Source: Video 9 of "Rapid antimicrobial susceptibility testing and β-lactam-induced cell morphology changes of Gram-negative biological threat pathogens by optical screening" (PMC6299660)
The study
The authors test whether an automated imaging instrument, the oCelloScope, can measure antibiotic susceptibility of Yersinia pestis, Burkholderia pseudomallei and Burkholderia mallei by time-lapse imaging of cells in drug-containing broth.

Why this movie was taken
It belongs to a set filming one strain at three concentrations of amoxicillin-clavulanic acid (AMC), a beta-lactam combined with a beta-lactamase inhibitor. Here wild-type B. pseudomallei ATCC 23343, a human isolate, is in broth with 8/4 µg/ml AMC, the lowest concentration used and equal to the CLSI breakpoint for susceptibility. Incubation is at 35 °C in a flat-bottom 96-well plate. No stain or fluorescent marker is described; the right panel is a greyscale image of the well. The left panel plots the instrument's growth value (SESA normalized; well label E2) against elapsed time (hh:mm). SESA finds bacteria by contrast with the background and sums their surface area; it does not count cells. The plot runs from 00:00 to a little over 12 h in 74 frames, so about 10 min apart. No scale bar is shown.

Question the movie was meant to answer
What do the cells look like over time at this AMC concentration, and how does the measured bacterial area change?

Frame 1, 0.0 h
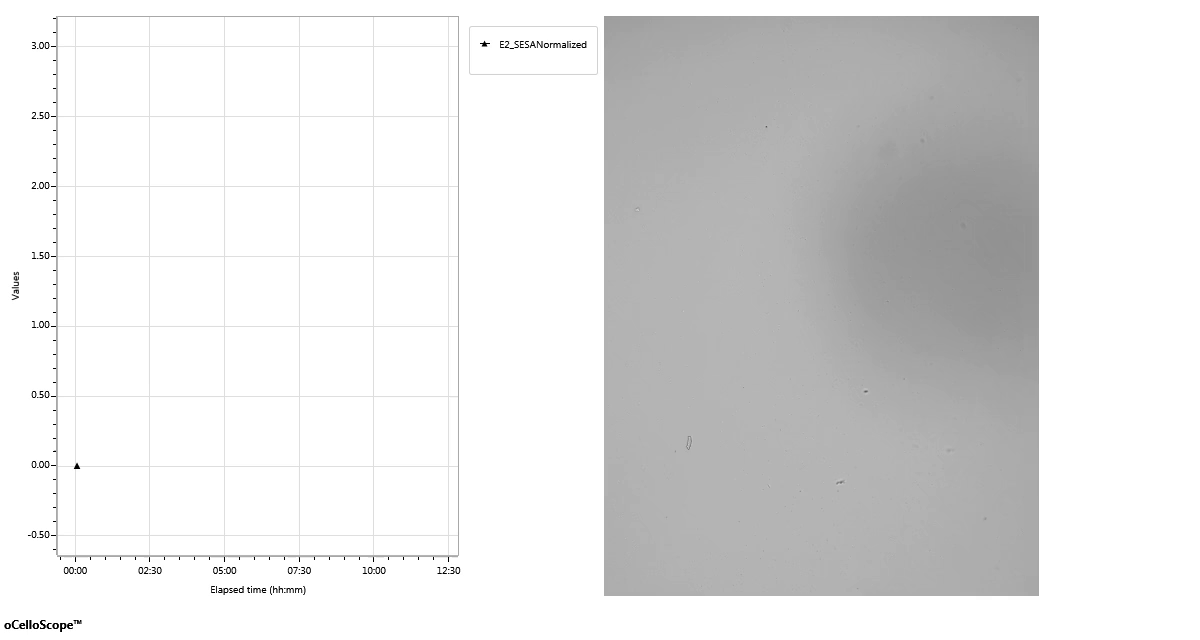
The system is a sparse population of Burkholderia pseudomallei, a Gram-negative rod, newly exposed to amoxicillin-clavulanic acid. Each cell is held in shape by a thin peptidoglycan wall between its inner and outer membranes. To grow and divide, it must cut this mesh open and insert new strands, which penicillin-binding proteins (PBPs) cross-link. From other work, amoxicillin acylates PBPs and blocks that cross-linking, while this species' chromosomal class A beta-lactamase, PenA, can hydrolyse the drug in the periplasm. Clavulanate inactivates PenA and so protects amoxicillin. The outcome depends on which PBPs are blocked and how completely: blocking the division PBP typically lets rods elongate into filaments without separating, whereas broader inhibition leads to bulging and lysis. The experiment asks which happens at the 8/4 µg/ml breakpoint.

At present the population is at its starting point. The broth holds only a few scattered small specks, some probably bacteria and some, such as the larger curved object, possibly debris; no filaments, clusters or microcolonies are evident. The broad shaded zone is probably uneven illumination, not growth. The SESA value of 0.00 is the normalized baseline, so it does not mean cells are absent, and later rises could reflect longer or swollen cells as well as more cells.

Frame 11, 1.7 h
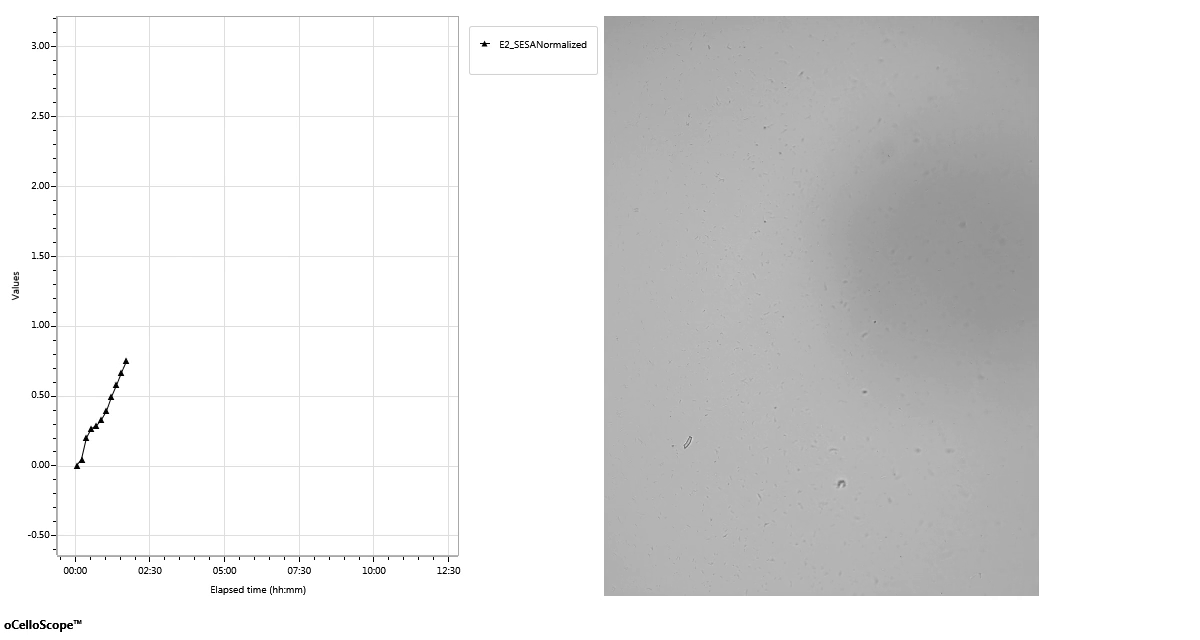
Over the first 1.7 h the population presents more detectable bacterial area, with no clear sign yet of drug damage. SESA climbs from 0 to about 0.75, and many more small, separate specks are scattered through the broth. The plotted value follows the logarithm (base 10) of the dark bacterial area in the images, so 0.75 means roughly a 5- to 6-fold gain. The steep step at 10–20 min is too abrupt for cell growth; a well of this strain without drug jumps in the same way, so it probably reflects cells settling into the focal plane. From about 0.8 h the rise becomes steady, which on this scale fits exponential growth, although continued settling could contribute.

No long filaments, swollen cells or obvious lysis are evident; some specks have become short dashes by 1.7 h, but the rods are too small here to separate normal growth from modest elongation. From other work, beta-lactams can acylate PBPs within minutes, yet their effects appear only as cells try to enlarge and divide. Early area gain therefore does not show resistance. The curved object is a hollow outline that changes orientation without enlarging, which favours debris over a growing filament.

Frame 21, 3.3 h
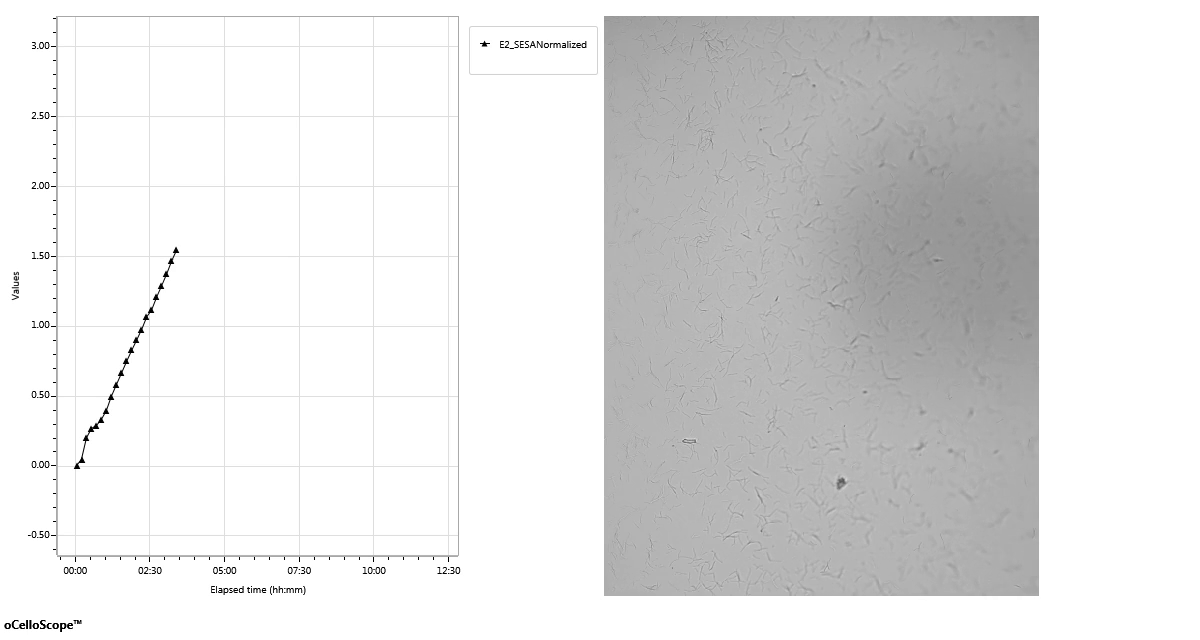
The bacteria are growing fast but seem to be failing to separate: many of the former specks are now thin, often bent threads, several times longer than before, spread across the well. Short threads become recognizable around 2.0 h, then lengthen and grow more conspicuous through 3.3 h. SESA rises almost steadily from 0.75 to about 1.54, roughly a 6-fold gain in area with a doubling time near 40 min. A drug-free well of this strain gains area about as fast, but as compact clusters of short cells without threads. The gain here comes largely from longer cells and should not be read as a matching rise in cell number.

This pattern fits filamentation. Amoxicillin is probably blocking septal cross-linking, most likely at the division enzyme PBP3, while side-wall synthesis continues, as in other Gram-negative rods; which PBPs it binds in this species has not been measured (PMC7364477). Septa cannot be resolved here, so chains of unseparated cells remain possible. No widespread bulging or loss of cells is visible, so the drug is disturbing division without yet slowing growth. One compact object has become larger and darker, perhaps a clump gathering cells.

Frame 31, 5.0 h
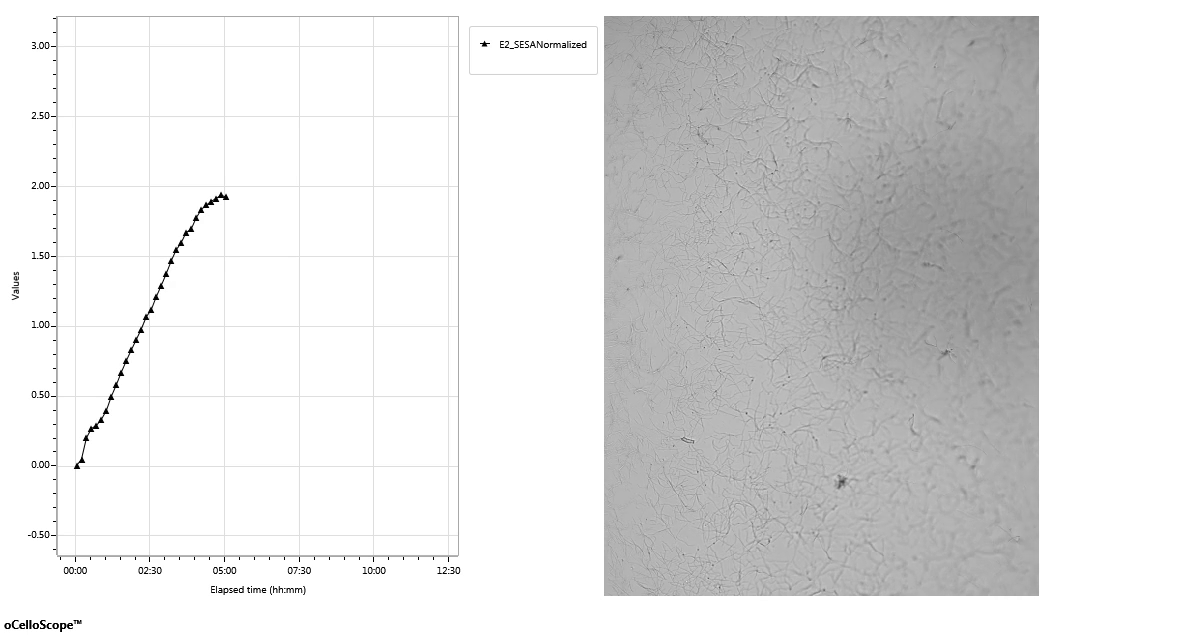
The bacteria have continued elongating into long, winding filaments, but their net gain in detectable area is now stalling as the first sign of wall failure appears. The separate short threads of 3.3 h have become a loose mesh of longer, crossing threads across the well, strengthening the case that growth is continuing without normal separation. SESA rises from about 1.54 to 1.83 by 4.2 h, roughly a doubling of area, then slows to about 1.92; the tiny final dip is too small to count as a loss.

From about 4.3 h, small round dark bodies multiply, mostly at places where a thread lay shortly before, and nearly triple by 5.0 h. They are probably bulges or wall-deficient spheroplasts, meaning that amoxicillin is now also undermining side-wall synthesis or repair. In other *B. pseudomallei* strains, longer AMC exposure can turn filaments into spheroplasts that lyse (PMC7364477), and amoxicillin's main targets in *E. coli* are reported to be PBP1 and PBP2 rather than PBP3 (PMC7364477). Condensed remnants or filaments seen end-on are alternatives. The bodies' timing supports faltering side-wall growth, or losses balancing growth, as the cause of the slowdown, but overlapping filaments could also hide area. No burst is resolved. The compact clump has barely changed, giving little support to continued gathering of cells.

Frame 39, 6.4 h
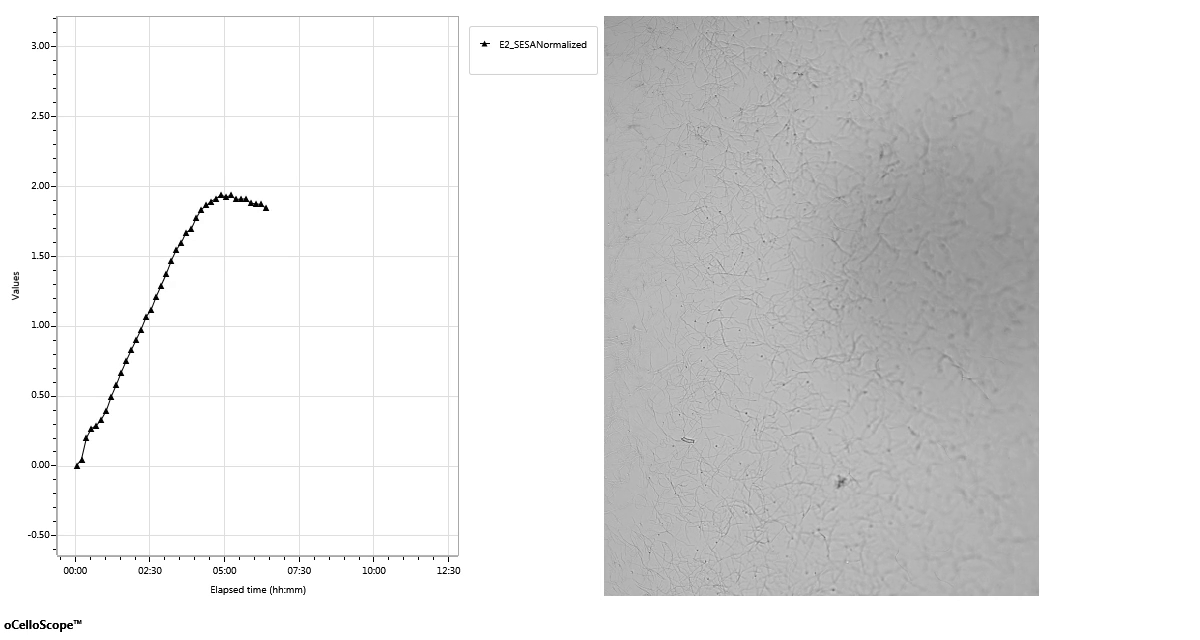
The filament population has stopped gaining detectable area and is now losing it. SESA holds near 1.94 until about 5.2 h, then drifts down to about 1.84 by 6.4 h. Because the scale is logarithmic, this small-looking dip means that about a fifth of the detectable area has gone, and it persists over many readings, unlike the brief dip at 5.0 h. The mesh of filaments remains, with many threads fainter but still continuous and no obvious new elongation. The round dark bodies reach their greatest number around 5.7–6.1 h.

Some filaments are probably lysing: where wall cutting outpaces PBP cross-linking, the envelope bulges and fails, and leaking cytoplasm leaves a low-contrast ghost that SESA detects poorly. Round bodies being most common as area begins to fall fits this order, and the gradual slope fits cells failing at different times. The debris-like curved object stays distinct, so a general loss of focus is a less likely explanation, although individual filaments could have shifted in depth. No burst is resolved, and fading does not measure viability; intact filaments could still survive or recover.

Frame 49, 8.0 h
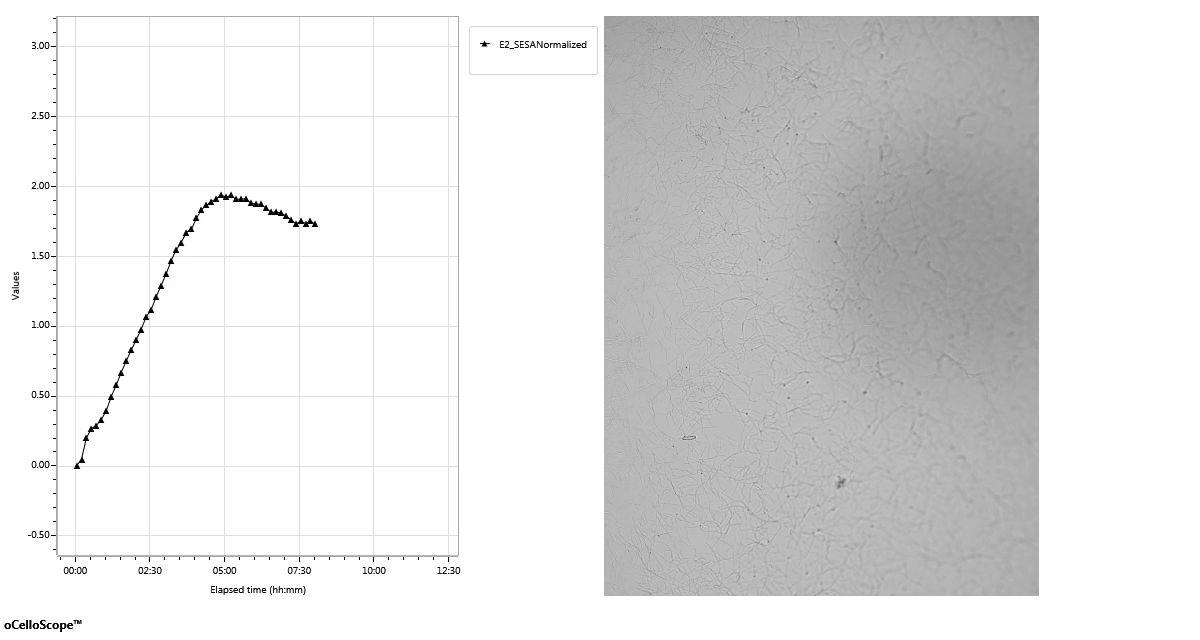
The filament population keeps losing detectable area until about 7.4 h, when the loss pauses. SESA falls from about 1.84 to 1.73, which leaves the detectable area nearly 40% below its peak, then flickers between about 1.73 and 1.75 to 8.0 h. Many threads become thinner and fainter, and the round dark bodies are down to roughly half their greatest number, while the clump and curved object remain distinct. This strengthens the case for gradual lysis: bulged or wall-deficient cells are short-lived, and filaments with failing walls probably lose cytoplasm and leave pale envelopes. The bodies could instead have drifted from focus; their end is not resolved.

The pause may mean that the most vulnerable filaments have already failed, or that loss is now balanced by growth of survivors. From other work, amoxicillin and clavulanate both degrade in warm solution, and any remaining PenA activity would further lower amoxicillin, so pressure on the PBPs may be easing. No renewed elongation or short dividing rods are evident, so recovery is not shown. SESA can also still count ghosts and debris, so the remaining area does not mean that most of it is living cells.

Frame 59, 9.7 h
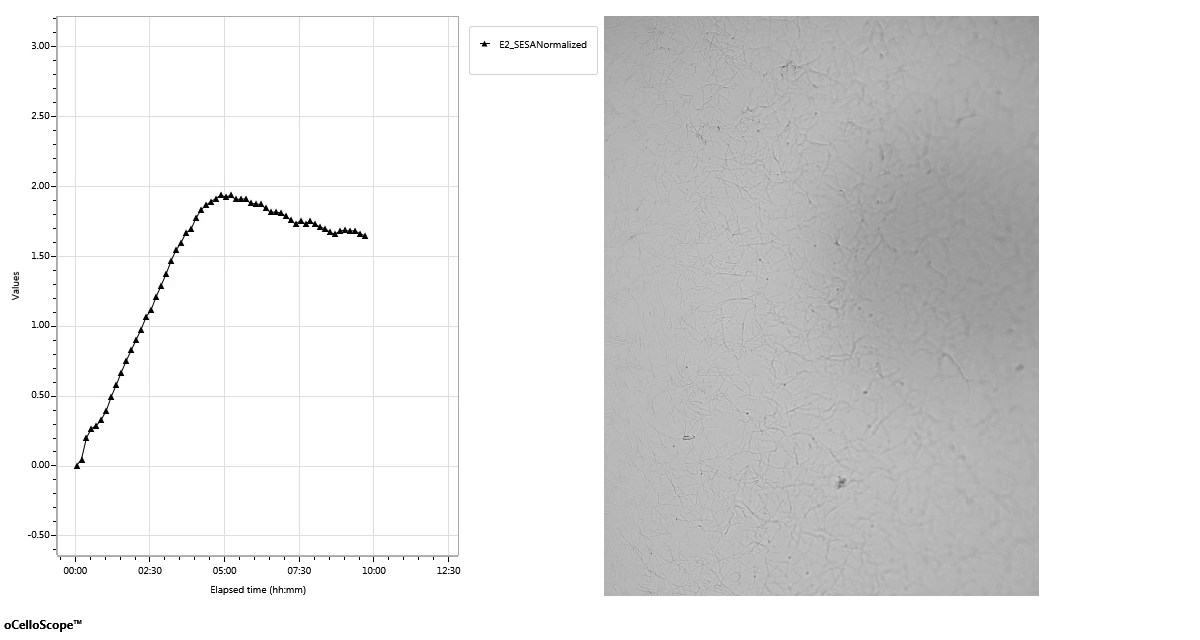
The filament population goes on losing detectable area, so the pause near 8.0 h was brief and did not mark recovery. SESA falls from about 1.73 to 1.66 by 8.7 h, holds near 1.68 until about 9.4 h, then slips to about 1.64, leaving roughly half the peak area on this logarithmic scale. The net loss is slower than between 5.2 and 7.4 h. Many threads are fainter, yet the mesh remains largely continuous, and the round dark bodies have thinned out further, giving no sign that they are growing cells.

This pattern fits continued lysis of a shrinking pool of vulnerable filaments. Filaments that have stopped building wall may resist longer, because beta-lactams kill mainly cells still synthesizing peptidoglycan. Alternatively, pale envelopes may be slowly disintegrating or drifting from focus. A small cluster becomes more distinct near the upper edge, perhaps tangled filaments or remnants. No short dividing rods appear, so regrowth is still not evident, but survival cannot be judged from area.

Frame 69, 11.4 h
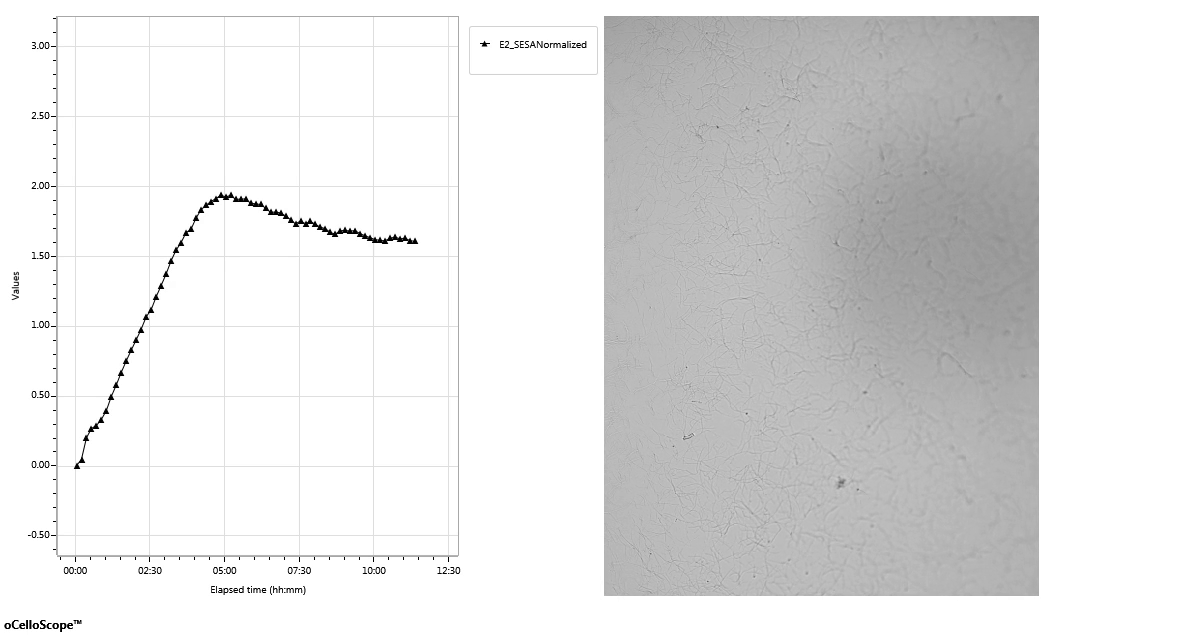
The filament population has almost stopped losing detectable area, and it is not regrowing. SESA slips from about 1.64 to 1.61 by roughly 10.0–10.3 h, then wavers between about 1.61 and 1.64 and ends near 1.61, a little over half the peak area having been lost. That late bump is no larger than earlier flicker. Many threads keep the same paths across the well without lengthening, few round bodies remain, and no short dividing rods appear.

The vulnerable filaments have probably mostly failed already, leaving arrested filaments and persistent envelopes. From other work, wall-synthesis arrest tends to protect cells from beta-lactam lysis, so some remaining filaments could be dormant but viable. If drug decay has eased inhibition of the PBPs, it has not produced visible recovery. Slow loss balanced by slight growth is also possible, but nothing here shows it.

The cluster near the upper edge has loosened into a drawn-out string of threads, so it was probably a slack tangle of filaments, not a growing colony.

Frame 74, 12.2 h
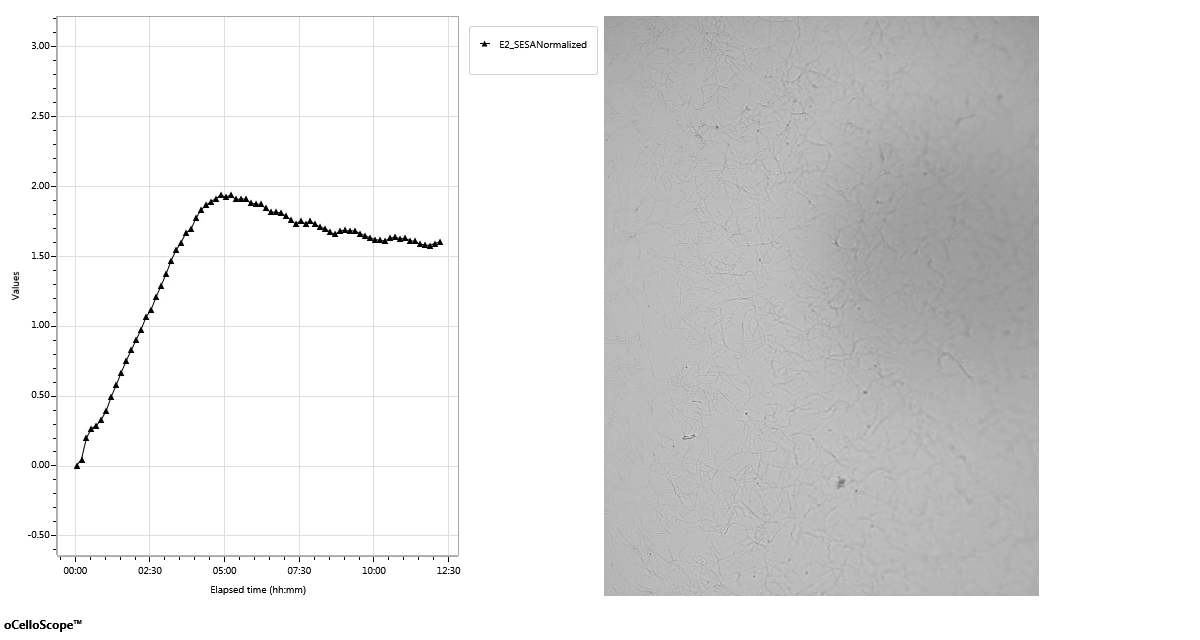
The filament population did not visibly change in this last interval. SESA dips from about 1.61 to 1.57 by 11.9 h and returns to about 1.60, a rise no larger than earlier flicker and so not evidence of regrowth. Individual threads keep their paths and lengths, and no short dividing rods appear.

Such fixed threads fit arrested filaments or persistent envelopes, and area cannot tell which remain viable. Overall, at 8/4 µg/ml the bacteria elongated without normal separation for about 5 h, then stopped gaining area and, on the logarithmic scale, slowly lost a little over half of it. The drug probably blocked septal PBP activity well before side-wall growth failed; round bodies then appeared on the filaments, with gradual lysis probably following. The early SESA rise therefore largely reflects filamentation and, read alone, could be mistaken for resistance; the sustained lack of regrowth fits inhibition, though it does not prove killing.

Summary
*B. pseudomallei* must cut its peptidoglycan wall and cross-link new strands with PBPs to elongate and divide. Amoxicillin acylates PBPs, and clavulanate protects it from the beta-lactamase PenA. Here cells kept growing in the drug but did not separate normally. SESA follows the logarithm (base 10) of the dark bacterial area. It rose from 0, with an abrupt early step probably due to settling, then climbed steadily from about 0.8 to 4.2 h, initially doubling area about every 40 min. Scattered specks became short threads by 2.0–3.3 h and a mesh of long filaments by 5.0 h. Division was probably blocked, most likely at PBP3, while side-wall synthesis continued. From about 4.3 h round dark bodies, probably bulges or spheroplasts, multiplied on the filaments as growth stalled. SESA peaked near 1.94 at about 5 h, declined from about 5.2 h, and levelled near 1.60 by 12.2 h, a loss of a little over half the peak area. Gradual lysis probably explains this decline, although bursting was never resolved. The round bodies mostly disappeared, many threads kept their paths, and no short dividing rods appeared.

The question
At 8/4 µg/ml, the cells become long, winding filaments, some with round bodies, that thin or fade but largely persist. Measured area rises for about 5 h, then declines slowly without regrowth by 12.2 h. The movie answers the question clearly for the area curve and overall filamentation (0.0, 3.3 and 5.0 h), and partly for later cell state (6.4, 9.7 and 12.2 h). Septa and lysis cannot be resolved, so filaments versus unseparated chains, the identity of the round bodies, and live cells versus ghosts remain open. The companion wells help: without drug, short cells form compact clusters, SESA reaches about 2.1 and the field later turns dark; at 16/8 µg/ml SESA peaks lower and earlier (1.71 at about 4.2 h) and round bodies largely replace the threads; at 32/16 µg/ml it stays below 1.2 and cells mostly become round without long threads. The early curves at 8/4 µg/ml and without drug nearly coincide, so area alone separates them late. One well per dose cannot establish susceptibility.

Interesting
1. Elongation stalls across the well near 5 h, just as round bodies appear. Side-wall synthesis may falter once further PBPs are blocked, or growth may be balanced by lysis. Confidence is high for the plateau and the bodies, moderate for the link, low for the cause. Track single filaments at higher magnification with a fluorescent D-amino acid marking new wall and a dye reporting membrane damage.

2. Many threads persist for hours after the peak. They could be arrested, viable filaments tolerating the drug, or empty envelopes. In other work two susceptible strains also stayed filamentous at their AMC MIC (PMC7364477). Confidence is high for persistence, low for viability. Remove the drug at 6 and 12 h, then film regrowth and count colonies, with live/dead staining.

3. Before the plateau, the drug hardly slows growth while altering division. From about 1.3 to 3.3 h area doubles every 38 min here and every 41 min in the drug-free well, although settling may add to both. Confidence is high for the similar curves, moderate for equal growth per cell. Measure filament lengths, cell numbers and biomass in replicate wells with and without drug.

